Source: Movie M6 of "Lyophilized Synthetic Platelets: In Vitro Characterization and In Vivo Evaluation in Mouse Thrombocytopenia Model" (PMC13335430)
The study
The authors make a freeze-dried version of a synthetic platelet, a liposome carrying three platelet-mimicking peptides, and test its properties in human plasma and blood and in mice. One assay pushes plasma through a collagen-coated BioFlux microfluidic channel and films platelets at the surface.

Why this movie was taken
It is the untreated low-platelet condition in a set of four (normal platelet-rich plasma, low-platelet plasma, and low-platelet plasma plus either fresh or freeze-dried particles). Human plasma was diluted to 20,000 platelets per µL (normal condition: 200,000) and no synthetic particles were added. Platelets are stained with Calcein AM (green). Soluble von Willebrand factor was added to the plasma. Single panel showing a stretch of channel under high shear (60 dyn/cm²). Samples were flowed for 10 min; the frame interval, the exact time span of the movie and the scale are not given. The condition is identified from the movie number; no label is visible in the frames supplied.

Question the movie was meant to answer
How does green platelet signal on the channel surface behave over time under flow at this platelet count?

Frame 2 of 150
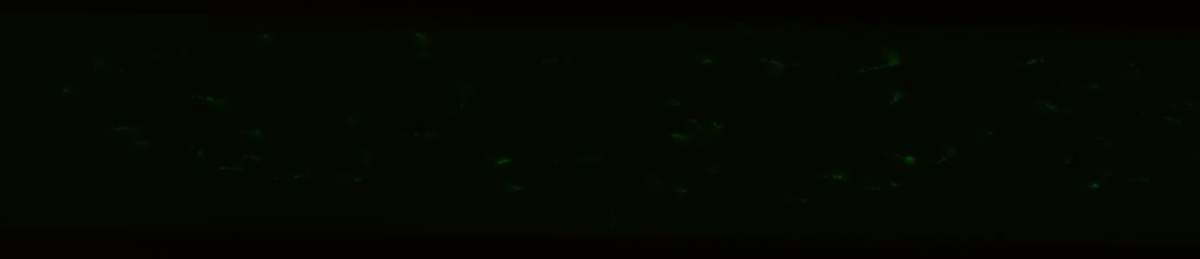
Platelets in this channel are doing the first job of hemostasis, catching on exposed collagen under fast flow. From other work, at high shear the von Willebrand factor (VWF) in plasma binds collagen and is stretched by flow, exposing sites that platelet GPIb grips briefly. That slows a platelet enough for GPVI and integrin α2β1 to engage collagen. Activation then releases ADP and thromboxane and switches on αIIbβ3, which anchors the cell and recruits others through fibrinogen and VWF. Calcein is trapped inside intact, esterase-active platelets, so it reports where they are, not whether they are activated.

The test is whether capture and aggregation can build at one tenth of the normal count, with no synthetic particles to help. Fewer cells reach the wall, and neighbours are probably too far apart to reinforce one another; plasma also lacks the red cells that push platelets outward in blood.

Platelets are already at or near the surface: several dozen weak, scattered calcein spots lie across the channel width, with most of the surface bare. Some form short streaks or rows along the channel, which could be small groups strung along the flow or cells moving during exposure. One frame cannot separate firm adhesion from tethering or passage, and no large aggregate is evident.

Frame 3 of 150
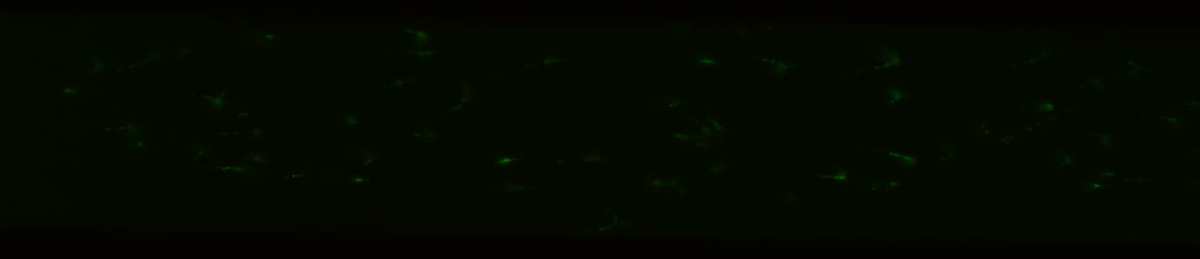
Many of these platelets are held by the surface rather than passing over it: most of the calcein spots from the previous frame are in the same places, including the elongated one mid-channel. At this shear a free platelet even a micrometre from the wall would travel at millimetres per second, so staying put points to bonds, probably VWF-GPIb tethers backed by GPVI and integrins. That partly settles the earlier doubt about passage, although two frames cannot show how long the bonds last.

Capture also seems to be continuing. Signal has appeared close to one side wall, and several weak spots are stronger, some with new signal beside or in line with them. Platelets may be landing next to bound ones, where VWF and released ADP would favour capture, or patches of collagen may simply be stickier. Compression of such dim spots could exaggerate the small shape changes. Most of the collagen remains bare.

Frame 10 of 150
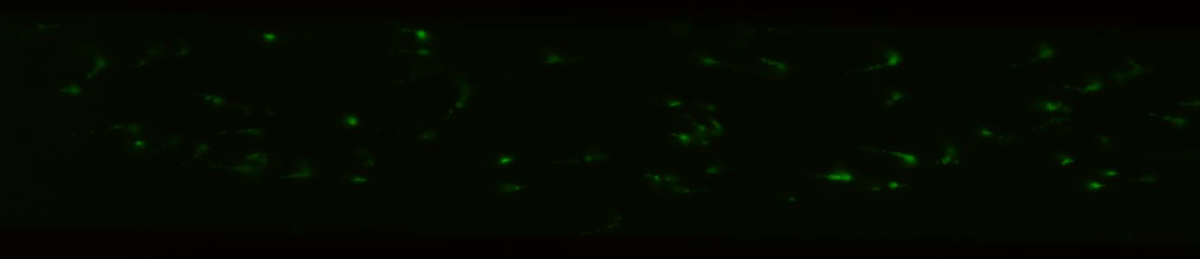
Bound platelets are now acting as seeds: calcein signal builds mainly at sites already occupied, while the collagen between them stays largely bare. The mid-channel elongated group and its neighbours have not moved, yet they are clearly stronger, and a barely visible site beside them has filled in. More platelets have probably joined each site, held by VWF and by αIIbβ3 bridges once the first cells activate; a small focus change could add to the brightening, and calcein cannot show activation directly.

Several sites now have a compact head and a thin, beaded tail, and the mid-channel tail has lengthened away from its fixed head. Because these shapes persist, motion during exposure no longer explains them. The tails may be platelets lined up on collagen fibres, which would suit their differing tilts, or on flow-stretched VWF strands; drawn-out membrane tethers are also possible. So low count has not prevented local growth, but the clusters remain small and separate.

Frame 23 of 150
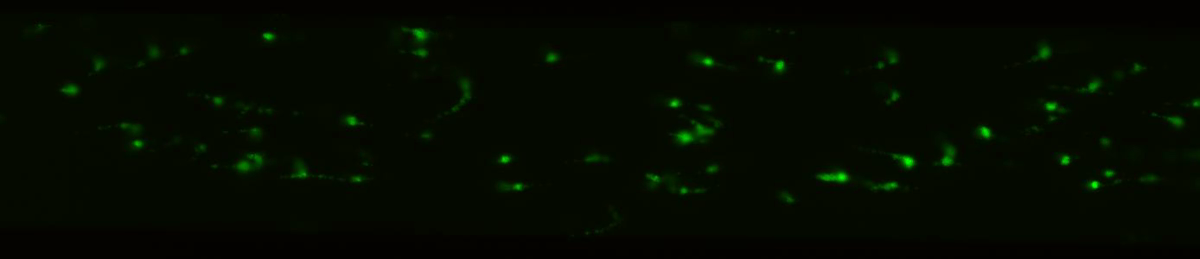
Platelet clusters are growing mainly by thickening at existing anchor points, and neighbours are beginning to join. In the mid-channel group, separate beaded platelets gradually fill in and merge into one patch beside the strongest cluster, while surrounding collagen stays mostly bare. Recruitment onto bound platelets therefore seems to outpace capture at new sites, probably through VWF and αIIbβ3 bridges helped by locally released ADP.

Several streaks are also becoming compact: one near a side wall changes from a beaded line into a strong, rounded head with a short tail. Its platelets may be drawn together by actomyosin pulling through αIIbβ3, or new arrivals may simply stack on the head. Tails lie on opposite sides of different heads, so flow-dragged membrane tethers cannot explain them all; collagen fibres fit better.

Attachment is not uniformly stable: one tailed cluster weakens while its neighbours strengthen, suggesting that some platelets detached, although thinning by spreading or a focus change is possible.

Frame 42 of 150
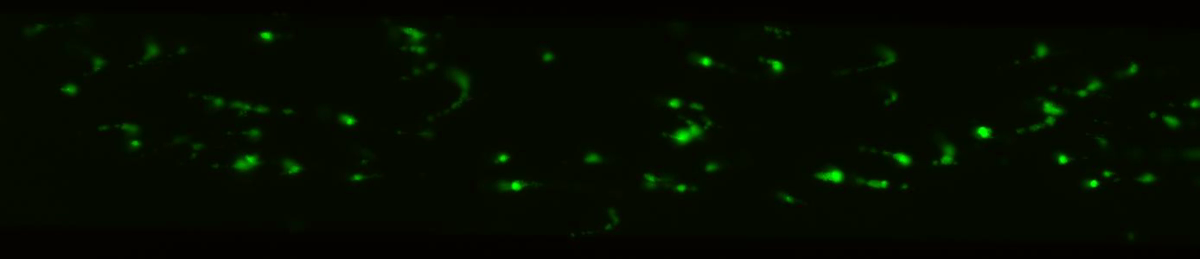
Platelet deposits are still gaining cells while neighbours consolidate. Calcein signal on the surface is about 40% higher than at frame 23, and most sites have strengthened, yet almost all of the gain lies on or beside platelets already bound. In the mid-channel group, the adjoining patch moves gradually into the strongest cluster and their gap closes into one compact mass, while a separate cluster just beside them stays put. Platelet actomyosin pulling through αIIbβ3 could produce this tightening, but so could flow dragging loosely held cells: several other heads creep slightly the same way along the channel. Because some barely move, stage drift is a poor explanation.

Platelets also fill in existing lines. One faint row becomes a chain of distinct beads, and the curved strands thicken, consistent with continued capture along collagen fibres or stretched VWF.

Some links are less durable. One long streak loses most of its connecting signal and leaves two separate clusters, and an isolated platelet site fades, by detachment, spreading or calcein loss. New sites are few and small and most collagen is still bare, perhaps because few platelets arrive or because only some collagen captures them.

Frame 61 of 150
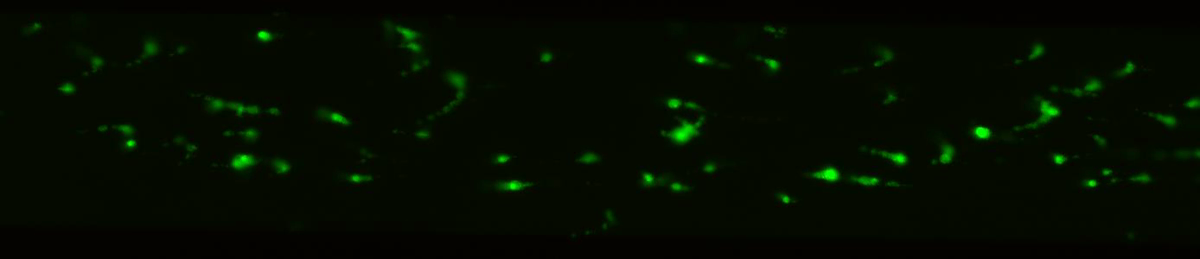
Bound platelets now mostly hold or rearrange, and accumulation is slowing: calcein signal gains only about 13% since frame 42, with no separate new sites. Few arriving platelets or few sticky patches left could both limit growth.

Most heads creep the same way along the channel, by different amounts. One compact cluster gradually stretches: its strongest signal slides toward a faint neighbouring deposit, which brightens, while its other end narrows to a taper. A nearby cluster moves the same way and weakens. Flow could be dragging platelets over breaking and re-forming VWF-GPIb and integrin bonds. Alternatively, actomyosin could be shortening strands anchored at that end. A long, faint thread that appears beside the mid-channel group points the opposite way; if flow pulled it out, the creep runs upstream and contraction fits better, but flow direction is not shown directly.

Fortunes differ between sites. A branched group further along fills in modestly, whereas the curved strand near one side wall loses a little signal and becomes more broken, through detachment, calcein loss or defocus. A faint beaded streak near one end of the field keeps its beads and only creeps, so it consists of held platelets rather than cells passing.

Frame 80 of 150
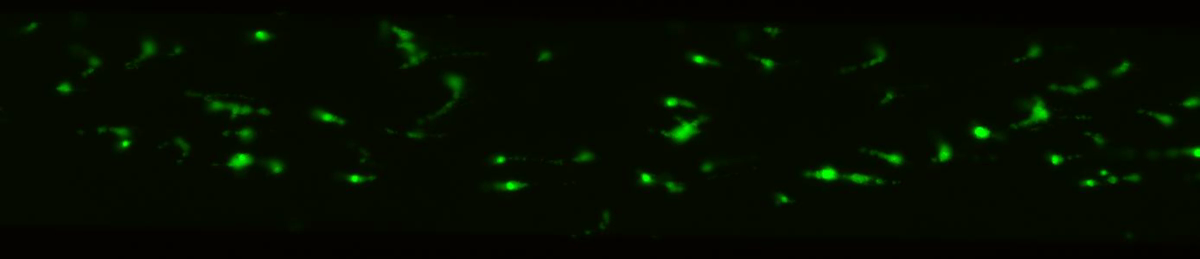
Platelet clusters still hold the same neighbourhoods while their strings slowly shorten. Most heads creep the same way along the channel by unequal amounts. The beaded streak near one end shows a pattern in this movement: the bead furthest along moves about twice as far as the next and nearly four times as far as the third, so their spacing closes, and a strong calcein cluster edges into view behind them. Graded shortening toward one end suggests platelets contracting along a strand anchored there, although flow packing loosely held cells together is possible.

Fine beaded threads extend along the channel from several heads, mostly on the side opposite the creep, and one lengthens until it bridges two clusters. The head it leaves hardly moves, so slipping of the head did not draw it out. Flow probably pulled it out as a membrane tether, or as small platelets and fragments on stretched VWF; if so, the thread side is downstream. Alignment with the flow makes collagen fibres a poorer explanation here than for the tilted, thicker lines.

Growth remains local: the branched group fills in between its arms, and a dim deposit nearby becomes a distinct bead, through capture or contraction. Most collagen is still bare.

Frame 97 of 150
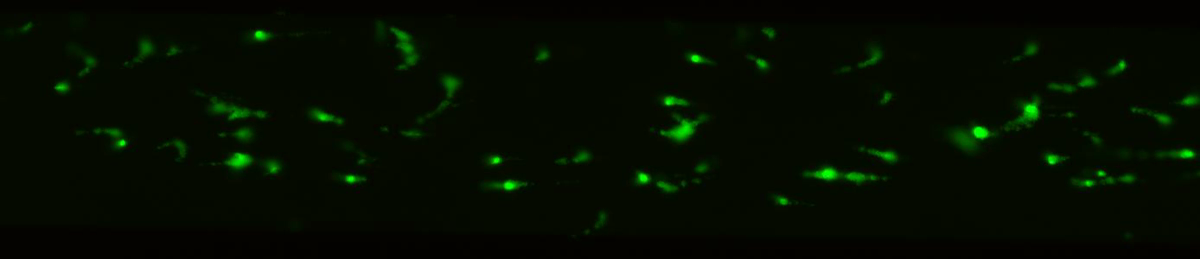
A whole platelet cluster now breaks from its anchorage and is caught again. Near the branched group, a cluster that had held its place vanishes between frames 85 and 86. In that single step a broad, soft calcein mass appears about one cluster length away, against the compact cluster beside it, and then stays put. The signal gained matches the signal lost to within a few per cent, so these are most likely the same platelets, now hanging partly out of the focal plane against their neighbour on VWF, αIIbβ3 bridges or membrane tethers. An unrelated aggregate arriving at that instant is less likely.

The cluster jumped toward the side on which threads extend and against the slow creep. A sudden release should follow the flow, so the thread side is probably downstream and the creep probably runs upstream, as contracting strands could do.

The branched group rounds into a stronger head as its arm thins into separate beads, fitting contraction with weaker attachments giving way. Threads also turn over: the bridge between two clusters fades and leaves a distinct bead beside one of them, while another head trails a new thread. Elsewhere slow creep continues and most collagen stays bare.

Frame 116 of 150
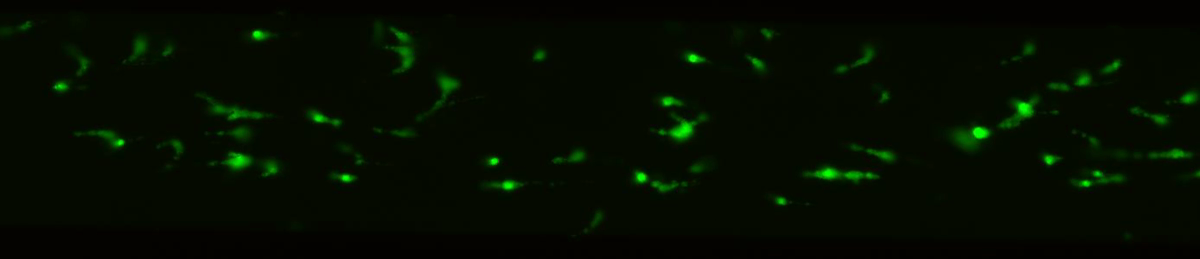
Platelets are being drawn slowly and steadily along their strands, with no obvious gain or loss of whole clusters and most collagen still bare. Speed depends on the site. On the thread side of the branched group, a small calcein bead moves toward the head at a nearly constant pace, about twice as far as the head itself, so the thread between them shortens. The compact cluster next to the soft mass scarcely moves. Unequal rates rule out simple stage drift, and a link that shortens suggests that platelets are reeling in a tether by actomyosin contraction. If the threads do mark downstream, this pull works against the flow; otherwise weakly bonded beads slipping under drag could look similar.

Strands also change unevenly. One dim strand sends small beads ahead of its main body, opening gaps where links are weak. The strong cluster that entered at one end moves further into view behind its beaded streak and closes on it rather than spreading out. A fine new thread trails a cluster beyond the branched group, fitting a membrane tether or stretched VWF.

The soft mass stays lodged, which supports firm attachment rather than brief arrest.

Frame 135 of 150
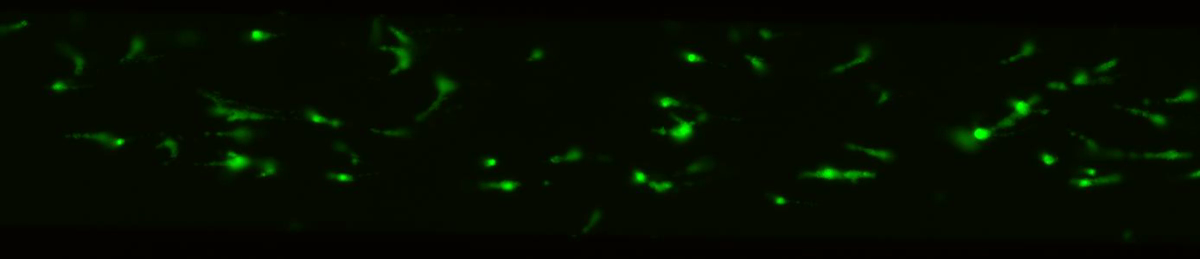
Most platelet clusters hold their sites while the fine threads between and behind them turn over quickly. One compact head near a side wall trails a thin thread that grows several-fold to around frame 130 and is then largely lost, although the head hardly moves; a second head toward the opposite wall throws out an even longer one that also disappears. Flow probably pulls these out as membrane tethers, or as VWF strands carrying platelet fragments, from anchored heads.

Another small cluster breaks loose in this interval. Between frames 130 and 131 it vanishes near one side wall, and a broad, dim calcein haze appears in the same step a short way toward the thread side, then persists. Most of the lost signal is recovered there, so the platelets were probably released and re-tethered out of the focal plane, as with the earlier soft mass.

Small beads keep closing on the heads beside them, moving several times farther than those heads and against the direction of this release. That fits contraction of platelets or retraction of tethers better than drag, though flow itself is not visible. The earlier soft mass stays lodged and most collagen remains bare, so platelets rearrange more than they accumulate.

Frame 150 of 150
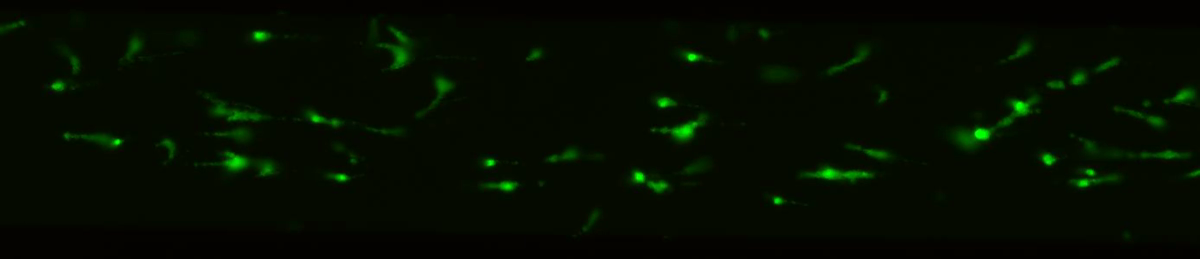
Loosely anchored platelets still give way late in the run. A tilted cluster that had held its place vanishes between frames 141 and 142, and in the same step a broad, dim calcein mass appears a short way along the channel, on the thread side, then stays put. About four fifths of the lost signal reappears there, so the cluster probably peeled off its collagen and was caught again, hanging out of the focal plane on VWF or membrane tethers, with some cells perhaps lost. This is the third such release toward the thread side, which strengthens the view that flow runs that way and that the slow creep, driven perhaps by contraction, runs against it.

In the mid-channel group, one arm disappears between frames 143 and 144 while the neck to its neighbouring bead strengthens by the same amount. The arm therefore most likely let go at its tip and folded onto the neck, again toward the thread side, rather than washing away.

Threads keep flickering from fixed heads. Most clusters persist, yet most collagen stays bare: platelets cover only about 8% of the channel, adhering and remodelling locally without building continuous cover.

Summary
Platelets use plasma VWF to catch on collagen at high shear. In other work, brief GPIb-VWF bonds slow the cell, GPVI and α2β1 engage collagen, and activated αIIbβ3 links neighbours. Times are frame numbers because the interval is unknown.

At frame 2, several dozen weakly labelled platelets or small groups already lay on the surface, and most were still in place at frame 3. Calcein signal then rose strongly to frame 23 and by another 40% to frame 42, nearly all at occupied sites, so bound platelets probably seeded local recruitment. Neighbouring deposits merged and compacted while some strands broke.

From about frame 61, remodelling dominated. Clusters crept one way at unequal speeds, strings shortened, and beaded threads appeared and vanished beside anchored heads. Three clusters broke loose abruptly, at frames 86, 131 and 142, and soft masses appeared beside their old sites in the same steps. Most collagen stayed bare.

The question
Platelet signal rises early at scattered sites, then largely plateaus as discrete, persistent clusters without continuous cover. At one fixed threshold they cover about 2% of the channel at frame 10, 5% at 23, 7% at 61 and 8% at 150.

The companion movies, identified by number, give context. The normal-count movie reaches about 47% by the same measure, with branching strands that join up; the two particle-treated movies reach about 30%. That supports a low-count deficit, and more platelet signal with particles, but each is one field and display settings and background differ. Growth also slows at normal count, so the plateau need not come from scarce platelets alone.

The rate stays open because there is no time scale. Calcein intensity does not count platelets, and the brightest cluster cores saturate, which hides some growth.

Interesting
Threads extend mostly to one side of the heads while most clusters creep the other way. All three released clusters, and an arm that folded at frame 144, jumped toward the thread side, so that side is probably downstream and the creep upstream. Beads along one string closed up as they moved, as contraction would produce. I am moderately confident of the direction, less of the cause. Tracer beads would give flow direction, and blebbistatin would test contraction.

Threads lengthen and vanish beside nearly stationary heads, as around frame 130. They may be membrane tethers or VWF strands carrying fragments. I am confident of the turnover, not the identity. Labelled VWF with a membrane dye, and GPIb blockade or ADAMTS13, could separate these.

The soft masses carry about 80 to 97% of the signal lost from the released clusters and then persist, so rupture here usually meant re-capture nearby rather than loss from the surface. Faster confocal imaging with sparsely two-colour-labelled platelets could follow the cells, and αIIbβ3 blockade would test the link.

